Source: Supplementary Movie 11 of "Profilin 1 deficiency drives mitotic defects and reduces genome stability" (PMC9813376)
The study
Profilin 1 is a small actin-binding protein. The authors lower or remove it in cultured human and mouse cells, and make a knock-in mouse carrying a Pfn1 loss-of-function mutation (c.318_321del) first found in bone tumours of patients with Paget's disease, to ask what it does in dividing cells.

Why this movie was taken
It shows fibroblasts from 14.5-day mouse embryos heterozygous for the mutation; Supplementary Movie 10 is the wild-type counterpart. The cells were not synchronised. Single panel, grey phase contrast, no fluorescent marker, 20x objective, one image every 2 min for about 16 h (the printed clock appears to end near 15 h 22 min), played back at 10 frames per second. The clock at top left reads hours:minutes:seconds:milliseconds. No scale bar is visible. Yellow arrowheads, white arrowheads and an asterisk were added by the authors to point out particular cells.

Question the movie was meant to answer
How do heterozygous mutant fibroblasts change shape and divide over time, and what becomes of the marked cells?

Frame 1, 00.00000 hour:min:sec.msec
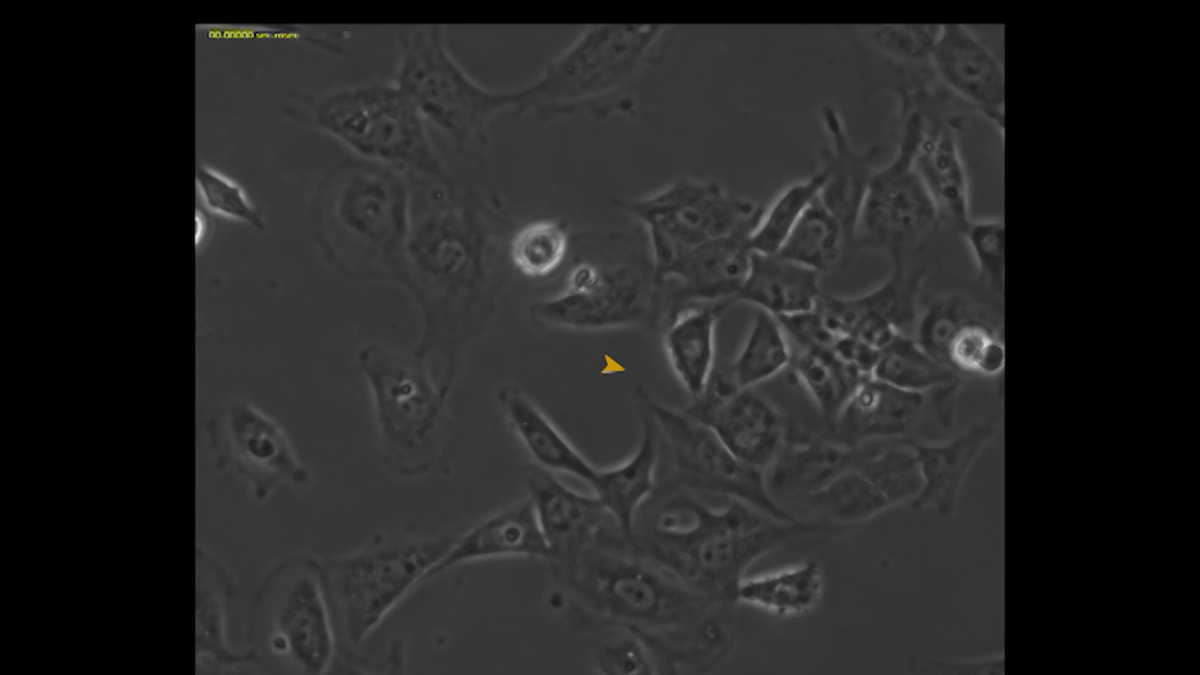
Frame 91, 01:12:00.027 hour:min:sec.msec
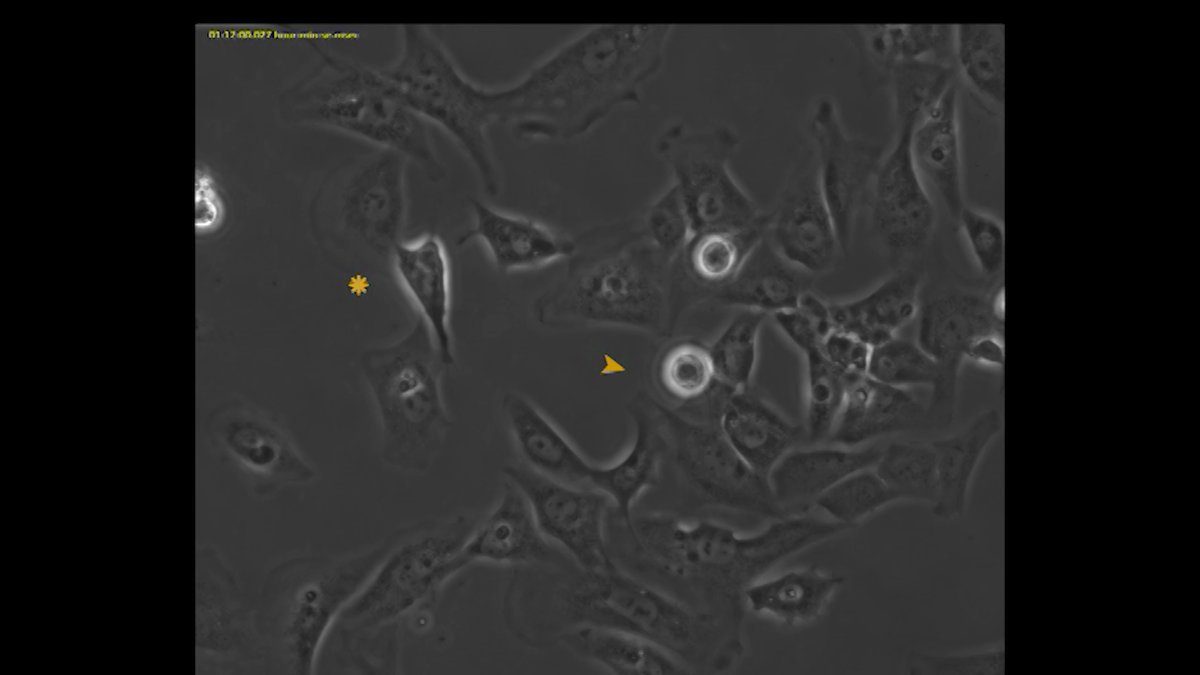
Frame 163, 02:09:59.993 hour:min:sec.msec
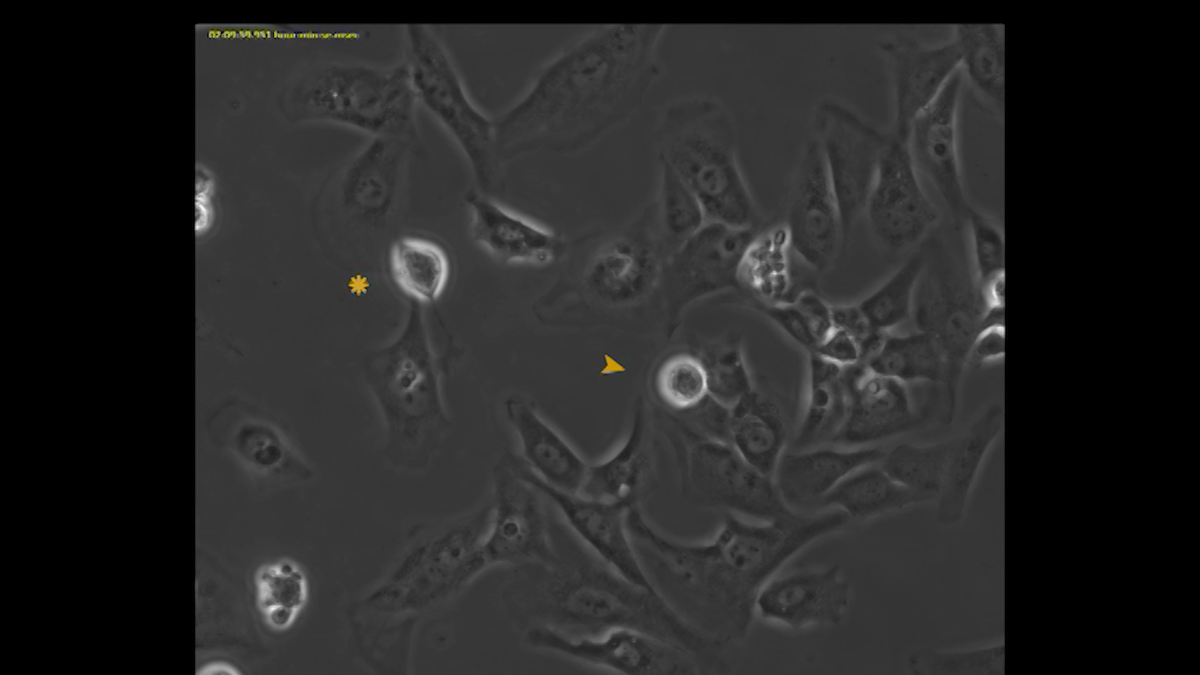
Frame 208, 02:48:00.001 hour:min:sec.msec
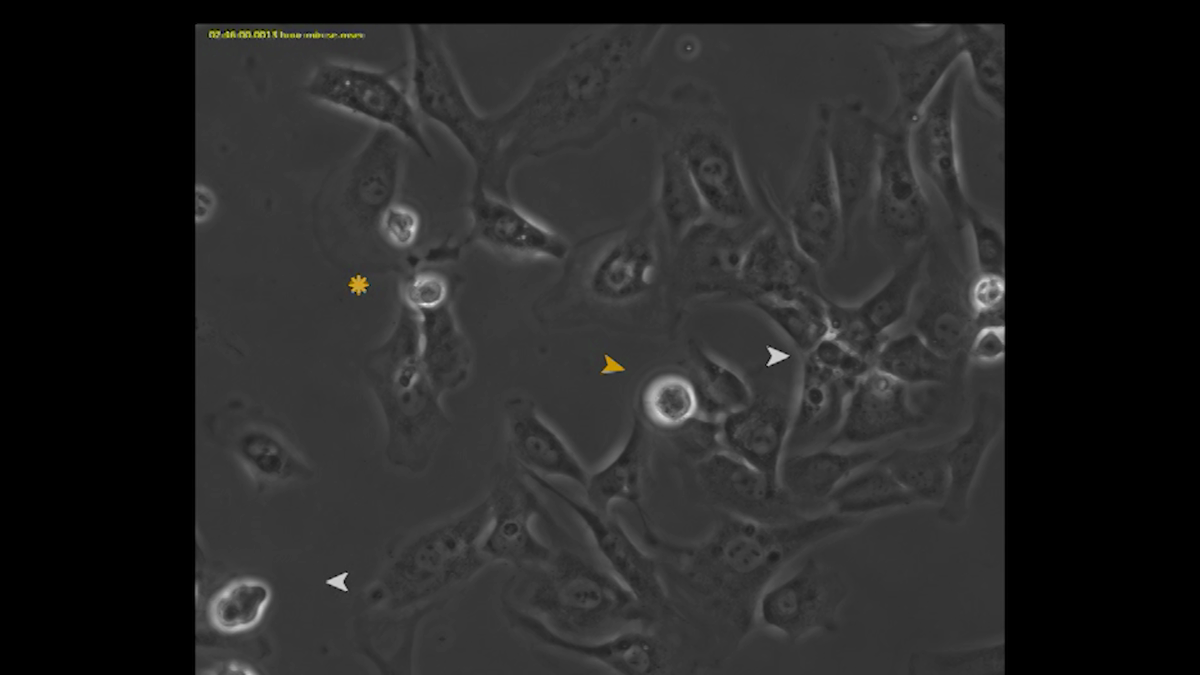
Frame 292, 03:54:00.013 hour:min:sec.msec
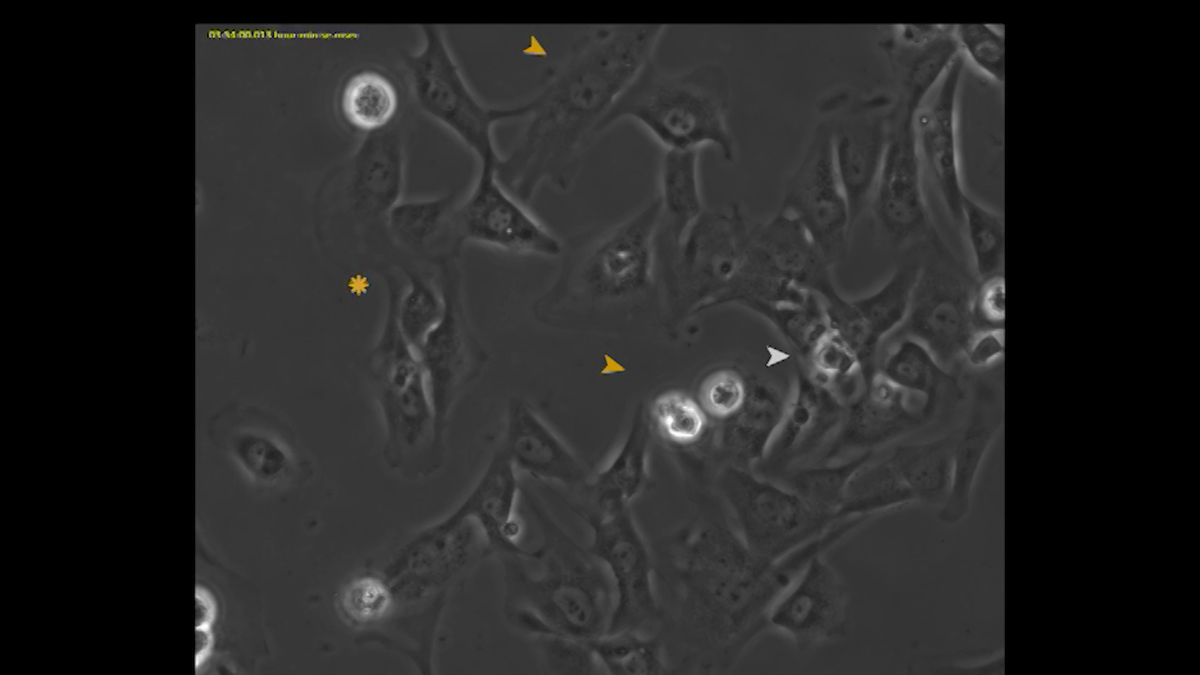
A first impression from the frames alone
Two cells that failed to divide carried large round inclusions before mitosis. Frames: the cell below the asterisk holds dark and ring-like round bodies beside its nucleus from the first frame. It still has them near 6:54, rounds and blebs around 7:24-7:34, respreads as one body and later shows two nucleus-like discs. The central cell that stretched into an arch and merged back into one body (10:08-11:06) was also vesicle-rich before rounding. The two clean lower-edge dividers show no comparable inclusions at this resolution. Known: internalised cells or large vacuoles can block furrow closure and give binucleate cells. Inference: part of the failure here may be mechanical obstruction, or reduced profilin may act first on vesicle or engulfment handling.

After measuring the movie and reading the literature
Round inclusions do not predict failed division
Round bodies were present in two fibroblasts that appeared not to divide, but also in two that divided in two (one mutant, one normal), and two failing cells had none of that size, so the bodies do not predict failure here.

The tests that would establish cause could not be run: there is no membrane, lysosome or DNA label, no bead feeding and no blind scoring. The test that could be run, comparing cells that divided with cells that did not, went against the finding.

A dividing cell can be stopped by something lodged in its middle. The first reader saw round bodies in two mutant fibroblasts that failed to split and none in two clean dividers. The bodies in the first failing cell are real: two or three lie beside its nucleus for hours before mitosis. It rounds, furrows, regresses and later shows two ring-like nuclei. The second failing cell holds mainly one dark body and fine granules; its froth at exit looks like blebbing, and two nuclei were not resolved.

The comparison fails. One of the supposedly clean lower-edge dividers has a dark round body of similar core size for at least 130 frames, up to rounding, and still yields two bodies that respread separately. In wild-type Movie 10, another cell carries such a body at its edge near the furrow and forms two lasting cells. Conversely, two marked failures had no body of this size. Altogether 2 of 4 body-bearing cells failed, against 2 of 5 without. Nine cells scored by eye cannot exclude a modest effect, but large bodies were neither necessary nor sufficient for failure among them.

Position gives mixed evidence. In the second cell the dark body ended in one lobe, outside the bridge, which meets the reader's own refutation criterion. In the first cell a body did lie beside the furrow as it ingressed, though at one edge against a neighbour. Interference in that single cell therefore remains possible. The cluster later moved off and the binucleate cell no longer showed it, so whether it was ever inside is unknown.

The paper reports cytokinesis failure in these fibroblasts and, in the passages read, says nothing of inclusions. Its Supplementary Fig. 3 shows a knockout RPE1 cell regressing with no large body evident at printed size. The nearest known result is chrysotile fibres in the bridge, where some cells regress and others finish; cell-in-cell structures are also linked to abnormal cytokinesis.

Best reading: bystander debris, engulfed fragments or vacuoles (inferred). Reduced profilin as the cause is the paper's account and was not tested here. Nothing new is established.

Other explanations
1. Obstruction of the furrow in case 1 only, 12-15%. For: body beside the furrow at 559-561. Against: at one edge, not visibly across the midplane; M and W6 divided with a body.
2. Obstruction as a general cause among the scored failures, <5%. Against: H and K failed without; case 2 body in a lobe; M and W6 divided.
3. Reduced profilin acts first on vesicle or engulfment handling, about 5%. Against: a wild-type cell has a similar body. Inclusion load per genotype was not measured, so this is untested rather than excluded.
4. Contact with the neighbouring asterisk daughter disturbs case 1, about 10%. For: it lies against the same side at 527-581 and itself rounds at 591-611. Force and causation untested.
5. Blebs read as vesicles in case 2: likely for the profiles at 759-769, which appear abruptly at exit. Does not explain the dark body seen before mitosis.

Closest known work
Nearest: PMC4891019 (opened by keyword). Chrysotile fibres in the intercellular bridge accompany regression, yet some fibre-bearing cells finish, passing the fibre to one daughter. Same: foreign material near the division plane with variable outcome. Differs: added fibres, mislocalised cytokinesis proteins.
PMC9816111 (opened by keyword): cell-in-cell structures in Pals1-mutant cortex are associated with longer mitosis, taller furrows and off-centre midbodies. Differs: neural progenitors, labelled internal cells, statistics.
PMC9813376 (source, opened): profilin loss gives cytokinesis failure; inclusions not discussed in the passages read.
PMC5127043 (not opened): internalised 30 nm beads and binucleate macrophages; far smaller cargo.
The earlier profilin chondrocyte study cited by the source was not found by search.
Left as new: nothing established; only an unlabelled description of bodies in a few fibroblasts.

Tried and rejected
Automatic dark-blob count: fired on nucleoli, halos and background. Replaced by radial profiles of named bodies; seeds that missed the body (main 735 and 823, other8 201) are not used.
Bright-round-cell detector: only listed candidate mitoses; it merges dead and mitotic cells, so no rates.
My first reading of cell M as body-free was wrong and is corrected.
Needed but not possible here: blind scoring, membrane/LAMP1/DNA labels, bead feeding, and z-position of the bodies. Movie 9 was surveyed, not scored.

